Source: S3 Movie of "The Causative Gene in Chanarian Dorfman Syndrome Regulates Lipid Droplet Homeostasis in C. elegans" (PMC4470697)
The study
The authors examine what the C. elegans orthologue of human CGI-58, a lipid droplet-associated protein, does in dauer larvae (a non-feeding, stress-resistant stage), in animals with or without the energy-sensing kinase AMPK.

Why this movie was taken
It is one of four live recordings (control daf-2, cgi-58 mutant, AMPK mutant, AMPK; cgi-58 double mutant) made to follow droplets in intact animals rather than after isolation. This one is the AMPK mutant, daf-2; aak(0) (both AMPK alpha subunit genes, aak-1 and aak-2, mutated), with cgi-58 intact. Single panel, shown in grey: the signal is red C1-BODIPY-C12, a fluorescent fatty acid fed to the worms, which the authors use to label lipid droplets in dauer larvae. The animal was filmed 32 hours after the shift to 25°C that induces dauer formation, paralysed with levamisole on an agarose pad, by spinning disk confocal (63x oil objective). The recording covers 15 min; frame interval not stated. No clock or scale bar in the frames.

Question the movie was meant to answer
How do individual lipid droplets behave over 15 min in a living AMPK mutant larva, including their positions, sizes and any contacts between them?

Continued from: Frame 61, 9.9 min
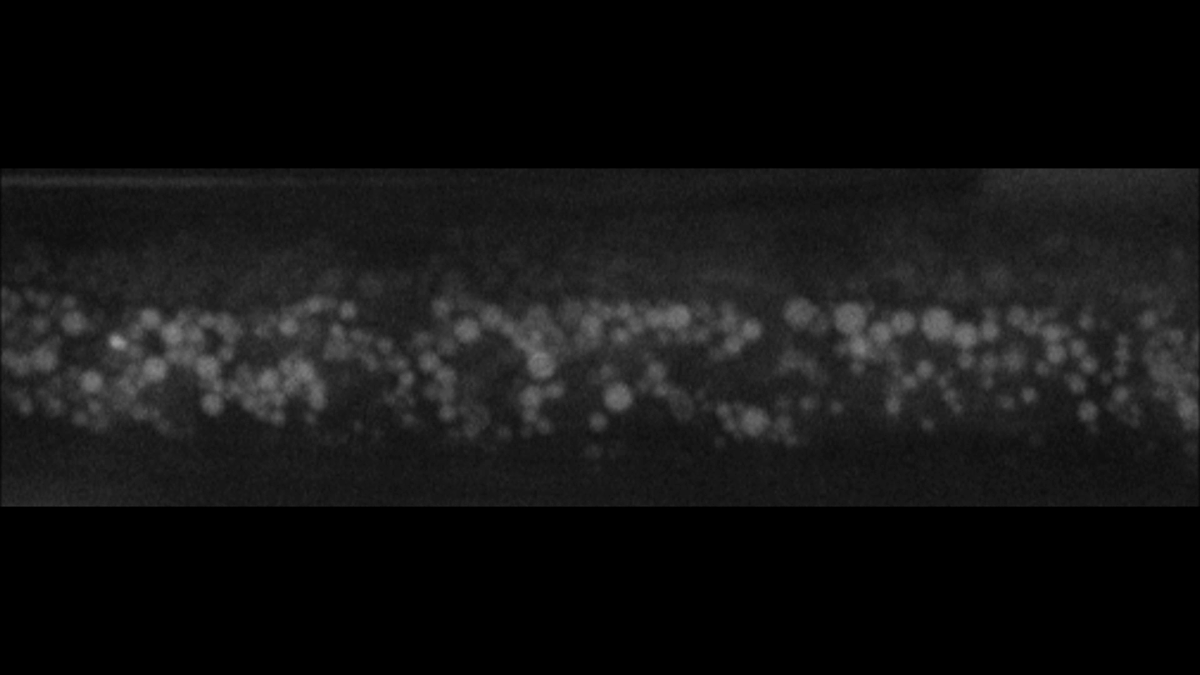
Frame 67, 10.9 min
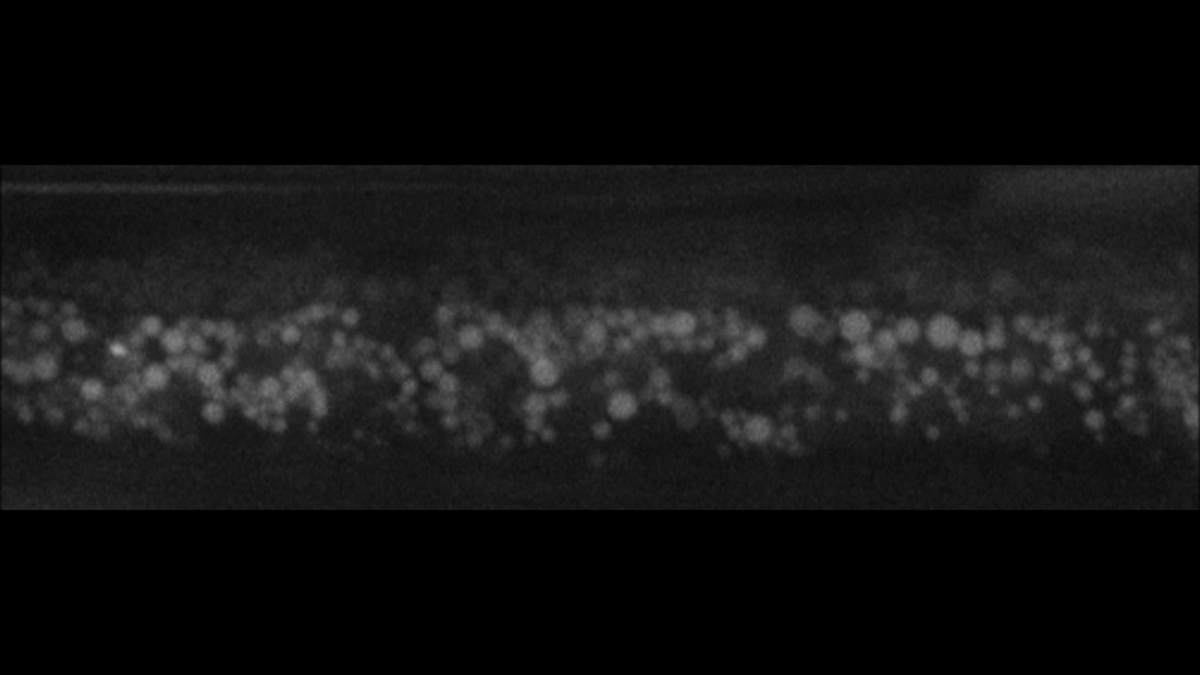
The lipid droplets again keep their arrangement while the view enlarges by about 0.6%, equally along and across the body. Stretching of the larva would be expected to narrow it, so the wider spacing is a change of picture scale and the animal itself shows no measurable strain. The line along the body shares the sideways shift.

The large droplets keep their diameters and partners. In the close-up, adjoining small droplets at the edge of a cluster remain separate bodies, as expected if each keeps its own phospholipid surface. The dim body near the isolated large droplet stays oval, dim and of the same size; small differences in its outline between pictures are no larger than the noise, so they do not show whether it is hollow or filled. No fusion is visible, and nothing here reports ATGL-1 lipolysis.

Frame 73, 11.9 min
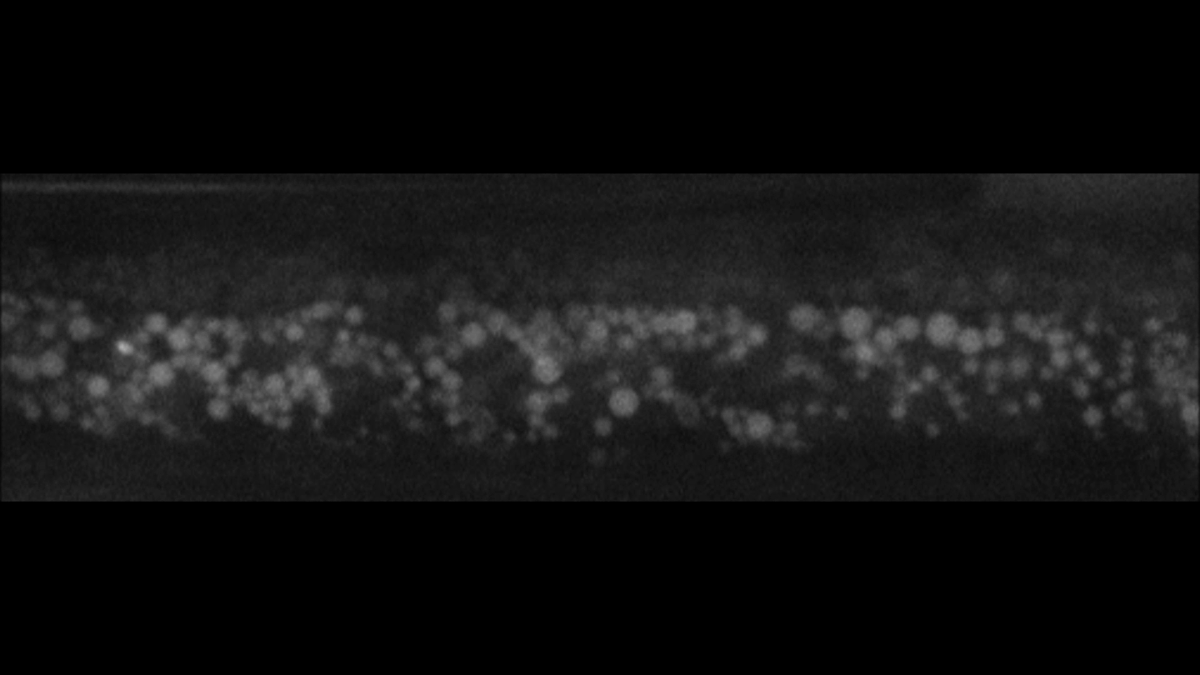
The lipid droplets keep their places inside the larva while the view shrinks by about 0.8%, equally along and across the body. Equal shrinkage in both directions is a change of picture scale; contraction of the larva would be expected to widen it. The droplets therefore give no sign of residual muscle activity under levamisole.

The large droplets keep their diameters and partners. In the close-up, the small droplets below a dark space do not join into a lasting single outline, so this is not fusion. The very bright body remains distinctly elongated, about 1.4 times as long as wide. Surface tension should keep a free lipid droplet round, so this modestly favours a gut granule or two unresolved bodies over a single lipid-rich droplet, although droplets pressed by neighbours can also be oval.

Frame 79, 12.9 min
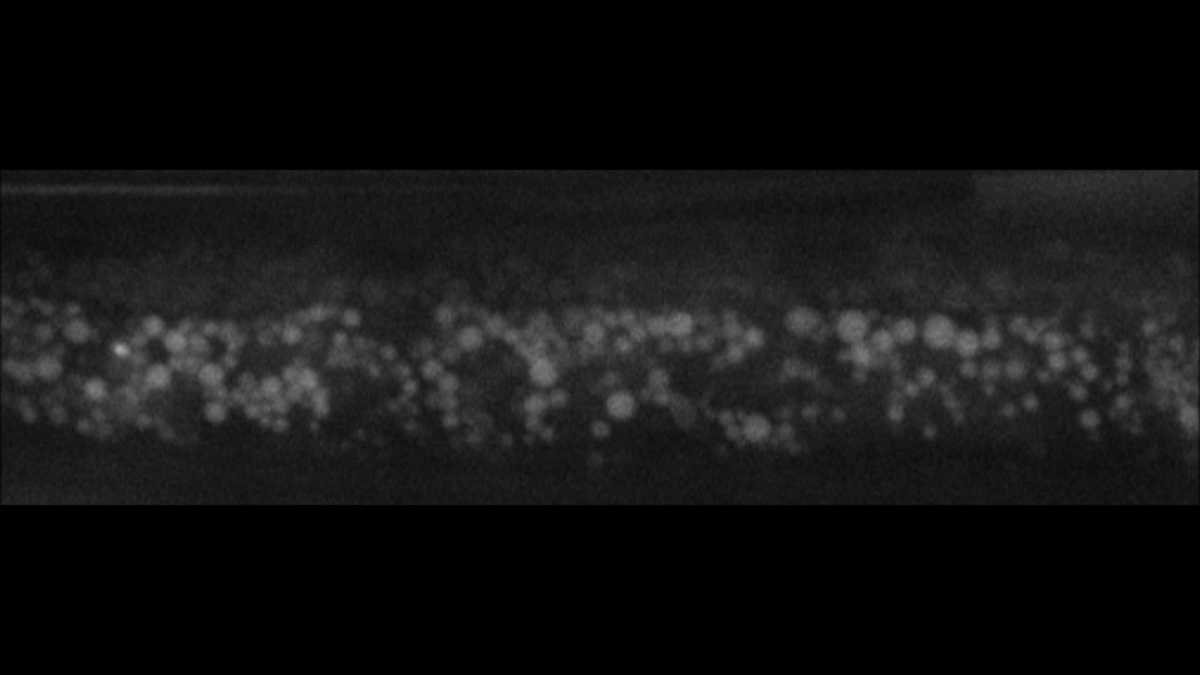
The lipid droplets shift as a rigid block this time: droplets at both ends and in the middle move by the same amount, lengthwise and sideways, and the line along the body shares the sideways shift. The spacing along the body does not change, so no droplet is transported within its cell. The shift may be drift of the animal or only a different framing of the view.

The large droplets keep their diameters and partners, and the small droplets beside them keep their positions and overall sharpness within the noise. No outlines join, so there is no sign of fusion.

The very bright body stays elongated, about 1.3 times as long as wide. The shape therefore remains mild evidence for a gut granule or two unresolved bodies over a single free droplet. The dim body near the isolated large droplet also stays oval, which could reflect overlap with a neighbour or an organelle that is not a droplet.

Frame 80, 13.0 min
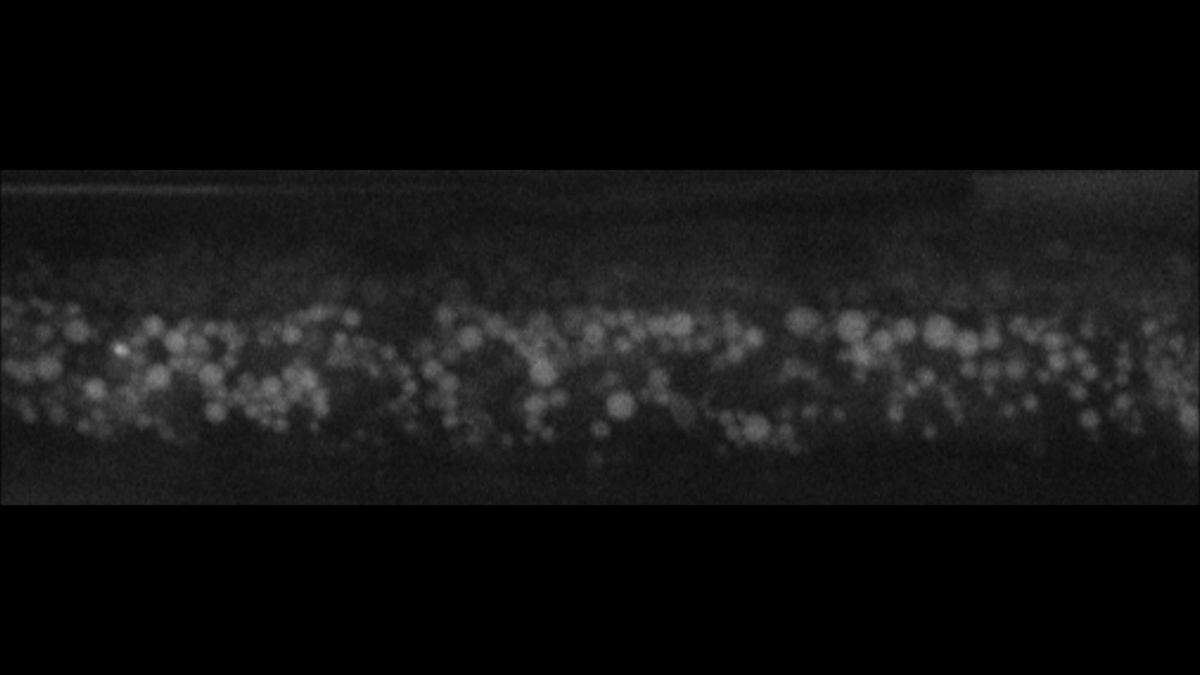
These last few seconds add no new observation of the lipid droplets: the same picture is held, so the lack of movement is not evidence of stillness. Darting or jitter between successive pictures, which are about a minute apart, would not have been recorded. The confinement inferred earlier rests on droplets being found in the same places minute after minute. In the close-up, a faint elongated streak below the row of large droplets may be several small droplets unresolved in a line, or an organelle that is not a droplet.

Over the 13 min so far, no resolved pair of large droplets has fused in this AMPK mutant with CGI-58 intact. Lipolysis by ATGL-1 remains untested: if a droplet emptied steadily over about five days, 13 min would remove only about 0.2% of its volume, too little to see here.

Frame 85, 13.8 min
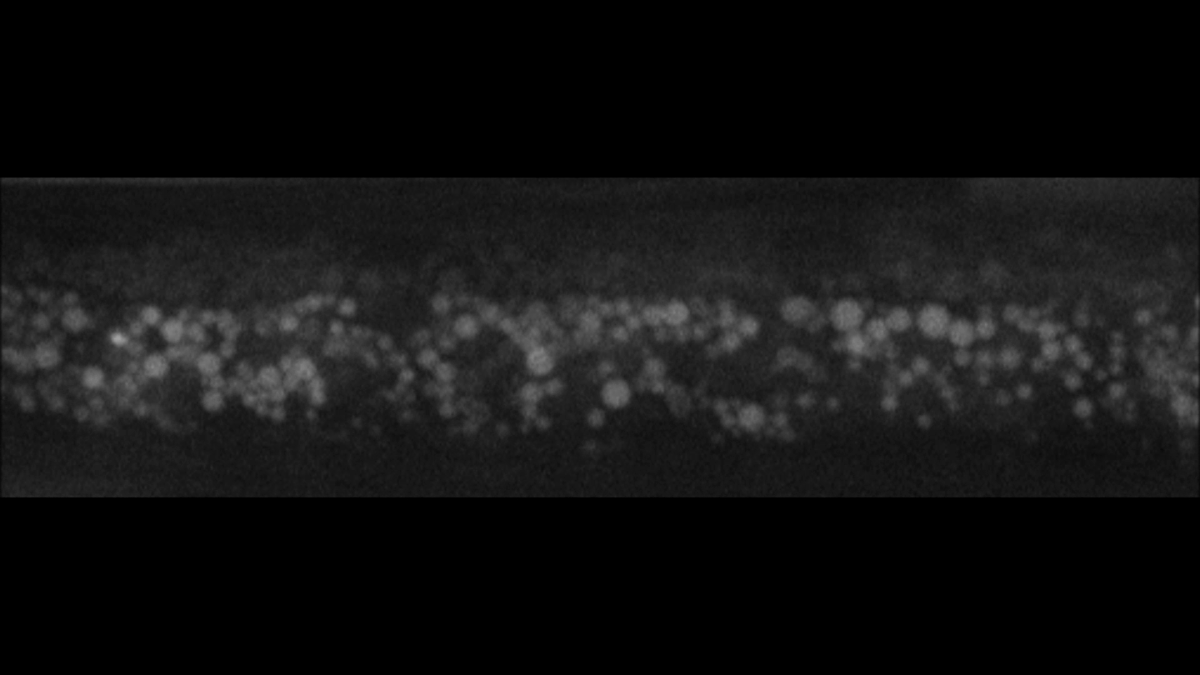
The lipid droplets show no transport within the cells. Droplets, dark spaces and the line along the body shift sideways together, and the view shrinks by about 0.4% along the body without widening across it, so this is again a change of picture scale and not shortening of the larva. The edge of the hazy region outside the droplet band slides slightly along the body relative to the droplets, so it probably belongs to something that is not fixed to them.

The large droplets keep their diameters and partners. In the close-up, the small droplets of the lower cluster and those beside the very bright body keep their places; differences in how distinct they look are within the noise, so they show neither merging nor growth. The dim body near the isolated large droplet keeps its oval outline, and its slightly lower signal is within its ordinary variation, so there is no sign that ATGL-1 is emptying it.

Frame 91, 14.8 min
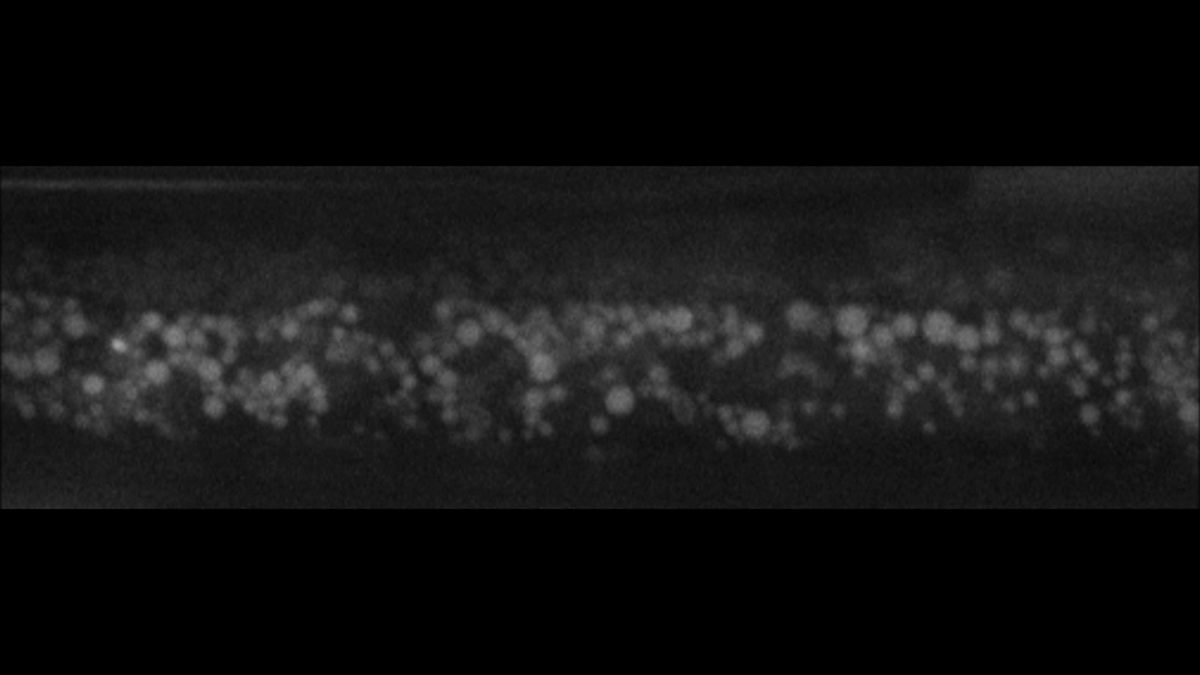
The lipid droplets keep their arrangement while the view enlarges by about 0.6%, equally along and across the body, so the larva itself shows no measurable strain. The large droplets keep their diameters and partners, and the small droplets in the lower cluster and around the dark space remain in place without joining into new outlines. The dim body near the isolated large droplet keeps its oval shape.

Over nearly 15 min, droplets in this AMPK mutant with CGI-58 intact stay confined and show no resolved fusion. The measurable ones average a diameter change of -0.6 ± 0.5%, so no net shrinkage is detected. That neither excludes slow lipid transfer nor measures ATGL-1 lipolysis. In the companion recordings, several pairs appear to merge in both animals that lack CGI-58, the single and the double mutant, so mergers of that kind would have been visible here. With one animal per genotype, this only hints that CGI-58 limits coalescence.

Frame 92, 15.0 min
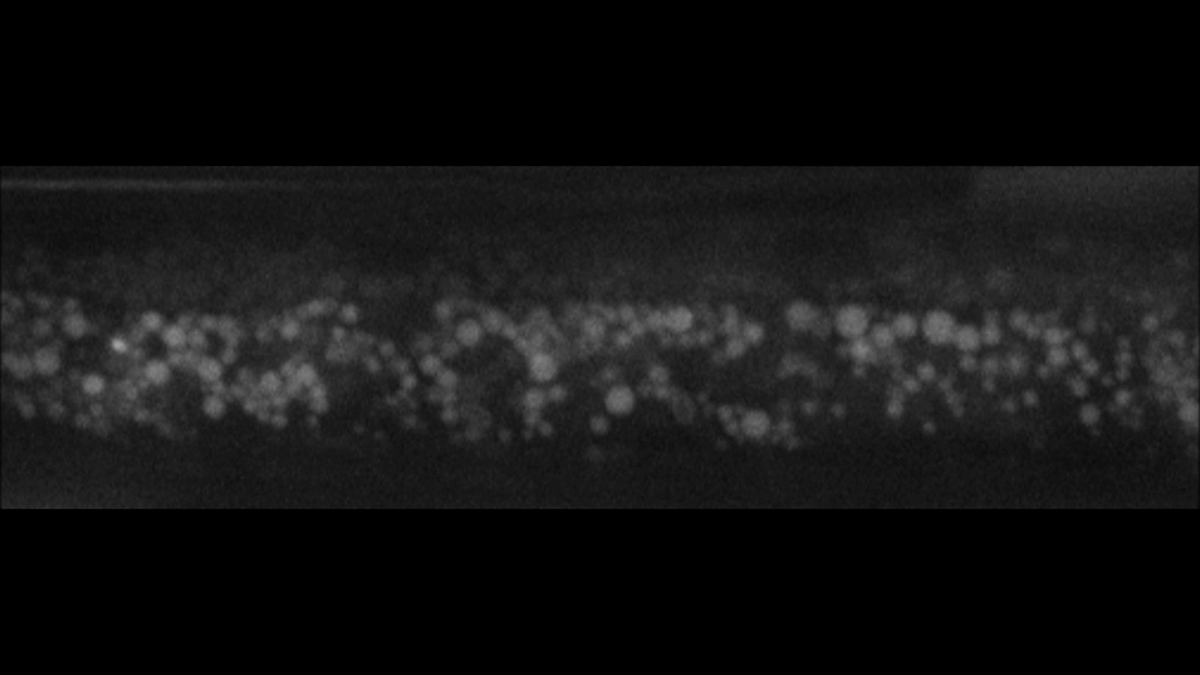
These final seconds add nothing new about the lipid droplets, because the previous picture is still held. Their unchanged diameters and partners therefore cannot be counted as further evidence of stillness, and the steadiness of this larva's fat stores is known only from minute to minute.

In the close-up, the dim body near the isolated large droplet is oval, with a faint rim and a slightly darker centre. A hollow organelle with dye in its membrane would look like this in a section through its middle, whereas a droplet core should be filled with C1-BODIPY-C12. Its oval shape and dim centre make a vesicle or lysosome-related organelle at least as likely as a droplet, although a droplet lying partly out of focus is not excluded. A marker for the organelle membrane would be needed to decide.

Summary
Dauer larvae do not feed; they live on triglyceride in lipid droplets, where surface proteins control lipase access. Earlier work showed that AMPK restrains ATGL-1, so AMPK mutants exhaust this fat prematurely (PMC4476745). In this mutant, with CGI-58 intact, C1-BODIPY-C12 showed many droplets of mixed size, probably intestinal, clustered around dark, unlabelled spaces. The recording holds 16 separate pictures about a minute apart, so movement within each minute is unseen. From 0 to 15 min the large droplets kept their diameters and neighbours. The pictures differ in framing and magnification (by up to 0.8%), similarly along and across the body, which accounts for the apparent drift and length changes; no muscle activity or body strain is shown. Sharpness stayed nearly constant, and no local change among droplets exceeded noise. Only the edge of a hazy, out-of-focus region outside the droplet band slid steadily along the body, by about one large droplet diameter in 15 min relative to the droplets.

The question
Largely yes, for large droplets. They hold their relative positions, sizes and partners in all 16 pictures; the isolated large droplet and its small neighbour keep their distance to about 2%. Across 65 measurable droplets the mean diameter change was -0.6 ± 0.5%, so no net shrinkage was detected. No resolved pair fuses or separates. The companion recordings show that such events can be seen: pairs appear to merge in the cgi-58 mutant (1–2 and 11–12 min) and in the AMPK; cgi-58 double mutant (1–2, 8–9 and 11–12 min), some staying elongated for minutes. I found no clear merger of large droplets in the daf-2 control, whose droplets are larger than these. One animal per genotype only hints that CGI-58 limits coalescence. Contacts remain ambiguous in one optical plane, and slow transfer or ATGL-1 lipolysis would be too gradual to detect.

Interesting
1. A dim oval body near the isolated large droplet keeps a faint rim and slightly darker centre throughout. It could be a vesicle or lysosome-related organelle with dye in its membrane, or a defocused droplet. Low to moderate confidence. Similarly dim bodies occur in the control and double mutant, so they are not specific to AMPK loss. Test: z-stacks with a lysosomal membrane marker such as LMP-1 and a droplet-surface marker such as DHS-3.

2. One small body stays brighter than its neighbours and elongated, 1.3 to 1.5 times as long as wide, from 0 to 15 min. It could be a gut granule, which BODIPY fatty acids label strongly in wild-type worms (PMC3004847), a droplet rich in labelled fatty acid, or two unresolved bodies. Its distinctness is certain; its identity is not. Test: record its unstained autofluorescence, use a gut granule marker, and bleach it to measure exchange.

3. Even the droplet lying apart from the clusters stays beside its small neighbour, suggesting tethering or confinement by unseen organelles. Moderate confidence in confinement, low in mechanism. Test: fast three-dimensional tracking with ER and cytoskeletal markers, then acute disruption of actin or microtubules.

